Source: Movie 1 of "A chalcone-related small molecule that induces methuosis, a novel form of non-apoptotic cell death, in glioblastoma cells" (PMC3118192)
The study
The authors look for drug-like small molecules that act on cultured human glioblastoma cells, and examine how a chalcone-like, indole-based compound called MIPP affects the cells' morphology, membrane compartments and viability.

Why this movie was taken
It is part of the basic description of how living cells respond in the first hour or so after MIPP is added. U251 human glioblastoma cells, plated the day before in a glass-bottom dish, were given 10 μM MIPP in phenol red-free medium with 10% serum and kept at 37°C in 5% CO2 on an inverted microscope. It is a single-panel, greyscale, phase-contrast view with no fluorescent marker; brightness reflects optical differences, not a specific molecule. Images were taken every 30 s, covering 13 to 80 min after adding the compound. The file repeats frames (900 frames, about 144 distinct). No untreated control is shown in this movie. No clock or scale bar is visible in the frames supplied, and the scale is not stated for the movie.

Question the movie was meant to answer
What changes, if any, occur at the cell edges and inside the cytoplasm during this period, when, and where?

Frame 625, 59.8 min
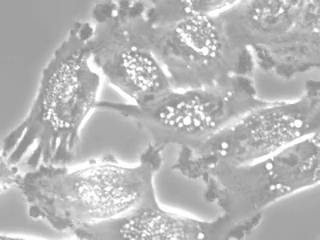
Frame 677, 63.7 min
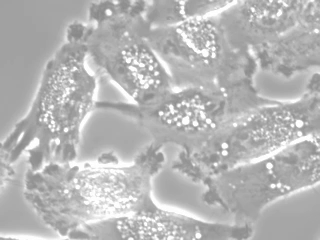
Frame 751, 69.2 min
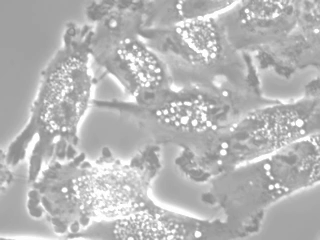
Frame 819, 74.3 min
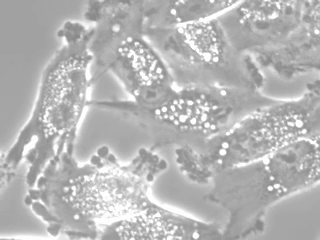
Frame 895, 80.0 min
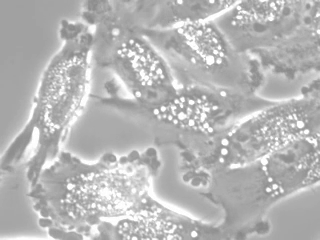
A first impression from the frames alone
Neighbouring vesicles stay side by side for over 20 min without fusing, although one of them takes in a smaller vesicle. Seen: two large vesicles come together at about 57 min and still have separate outlines at 80 min, with a smaller one beside them. The earlier notes record that the smaller member absorbed a tiny vesicle at about 62 min. Elsewhere in the same movie, pairs merge within about one to three minutes of apparent contact. Inference: a fusion-competent vesicle refuses one partner but accepts another, so matching identity (Rab5/Rab7 stage, tethers, SNAREs) may limit fusion rather than contact. Overlap in depth without true contact is the main alternative.

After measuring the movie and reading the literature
Neighbouring vacuoles pause together, then drift apart unfused
In drug-treated glioblastoma cells two swollen vacuoles sat next to each other for about 19 minutes without merging, while the lower one absorbed two small vesicles, and then they moved apart; a few other neighbours also stay unfused, and nothing in the movie shows why.

What could not be tested comes first: whether the two membranes touched, whether they lay at the same depth, which Rab proteins they carried, and how often a contact leads to fusion. The cause is therefore open.

Macropinosomes taken up after MIPP swell by merging, and the first reader noticed one pair that did not. The pair is real. Two vacuoles approach at about 57 min and keep a spacing of about 7 px, roughly 4 um by the Fig. 2A bar, until 76.7 min. The lower one takes in two small vesicles, near 62-63 and 68 min. The second leaves a step in its diameter, 5.20 to 5.79 px, that its neighbour does not share; the first step is less clean because both discs brighten. So the lower vacuole could fuse during the encounter.

The ending was misread. From 77 min the pair separates, reaching 9.5 px with background between them at 80 min. The encounter lasted about 19 min, with about 14 of apparent edge contact. At about 0.6 um per pixel even that may have been a gap.

The comparison is weaker than claimed. The one Fig. 2A pair I followed touches at about 30-31.7 min, parts to 17 px, returns and fuses at 36.4-36.8 min. A failed first meeting need not mean incompatibility, although that contact was much shorter than 19 min. It also shows that large vacuoles can merge. Inspecting the long neighbour runs by eye left 3 clean pairs of 26 in the main movie, one being the index pair, and 2 of 10 in Movie 2; the rest were cell-edge halos, debris or crowds. My earlier census counts are withdrawn. Long unfused neighbours thus recur, but in small numbers and without a fusion rate beside them.

The paper reports coalescence, slower fusion after 95 min, and crowds of separately outlined vacuoles, mostly Rab7-positive with some EEA1 or Rab5 rings. That mixture keeps an identity mismatch possible, but no marker was imaged here and a young small vesicle, accepted twice, would be the less matched partner (inference). The nearest paper opened, on yolk-sac endoderm, already describes fusion that depends on partner, size and actin.

My reading is infrequent fusion between large vacuoles, or a hidden gap, with small vesicles still able to merge. What is left as new is one example, of low interest.

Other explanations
Percentages are judgements and overlap. 
(a) Depth separation or sub-resolution gap, about 40%, may be part of the main explanation. For: single plane, about 0.6 um/px, free parting. Against: both sharp and moving together about 19 min. Untested. 
(b) Identity mismatch (Rab5/Rab7, tethers, SNAREs), about 12%. For: Fig. 3 shows EEA1-positive rings largely separate from Rab7-positive ones, and Fig. S1 some Rab5 rings at 30-60 min, so mixed identities exist. Against: most vacuoles carry Rab7, and a young small vesicle would be the less matched partner (inference), yet was accepted twice. Untested. 
(c) Size or actin force, about 15%. For: both accepted partners are small; size/actin matter in yolk-sac endoderm. Against: one large-large fusion at 36.4-36.8 min; in that paper late endosomes of any size fused. Untested. 
(d) Kiss-and-run or hemifusion, under 5%; no content marker. 
(e) Tracking or repeated-frame artefact for the index pair, under 2%.

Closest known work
PMC11498936 (opened, passages), nearest: live late-endosome fusion in yolk-sac endoderm; homotypic fusion is explosive (20-50 s), heterotypic slow/bridge-like, size and actin dependent. Same: partner-dependent fusion of micron-sized endosomes. Differs: mouse tissue, no drug, times fusion once begun, not waiting time. Left as new: one example of a 19 min unfused meeting with two small-vesicle uptakes in MIPP-treated cells. 
PMC3118192 (source, opened): same movie; coalescence and later slow fusion; no dwell times. 
PMC13143211 (opened, passages): Dictyostelium macropinosomes dock and fuse with phagosomes by PI(3,5)P2/PIKfyve state; chance proximity noted. Differs: organism and target. 
PMC8980073 (opened, passages): small Rab7/PripA vesicles fuse with new macropinosomes; no stalled pair. 
PMC8186482 (opened, passages): tethered unfused late endocytic organelles after SNARE loss, by EM; knockout cells. 
PMC8610251, PMC6335761: search openings only.

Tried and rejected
Strict census (first attempt crashed): failed its positive control, splitting the index pair into 5 and 7 min. Relaxed census: recovered the index pair, but inspection showed only 3 of 26 main-movie and 2 of 10 Movie 2 long runs to be clean pairs, so its counts are withdrawn. The 65 min Movie 2 run lies on a debris-like bright body. Fitted radii in a check trade off with amplitude; fixed-threshold diameters used. A late enlargement (5.83 to 6.29 px) and upward shift of A at about 79 min could be a fusion but no donor was identified. The reader's rule that pairs elsewhere merge within one to three minutes was rejected as general.

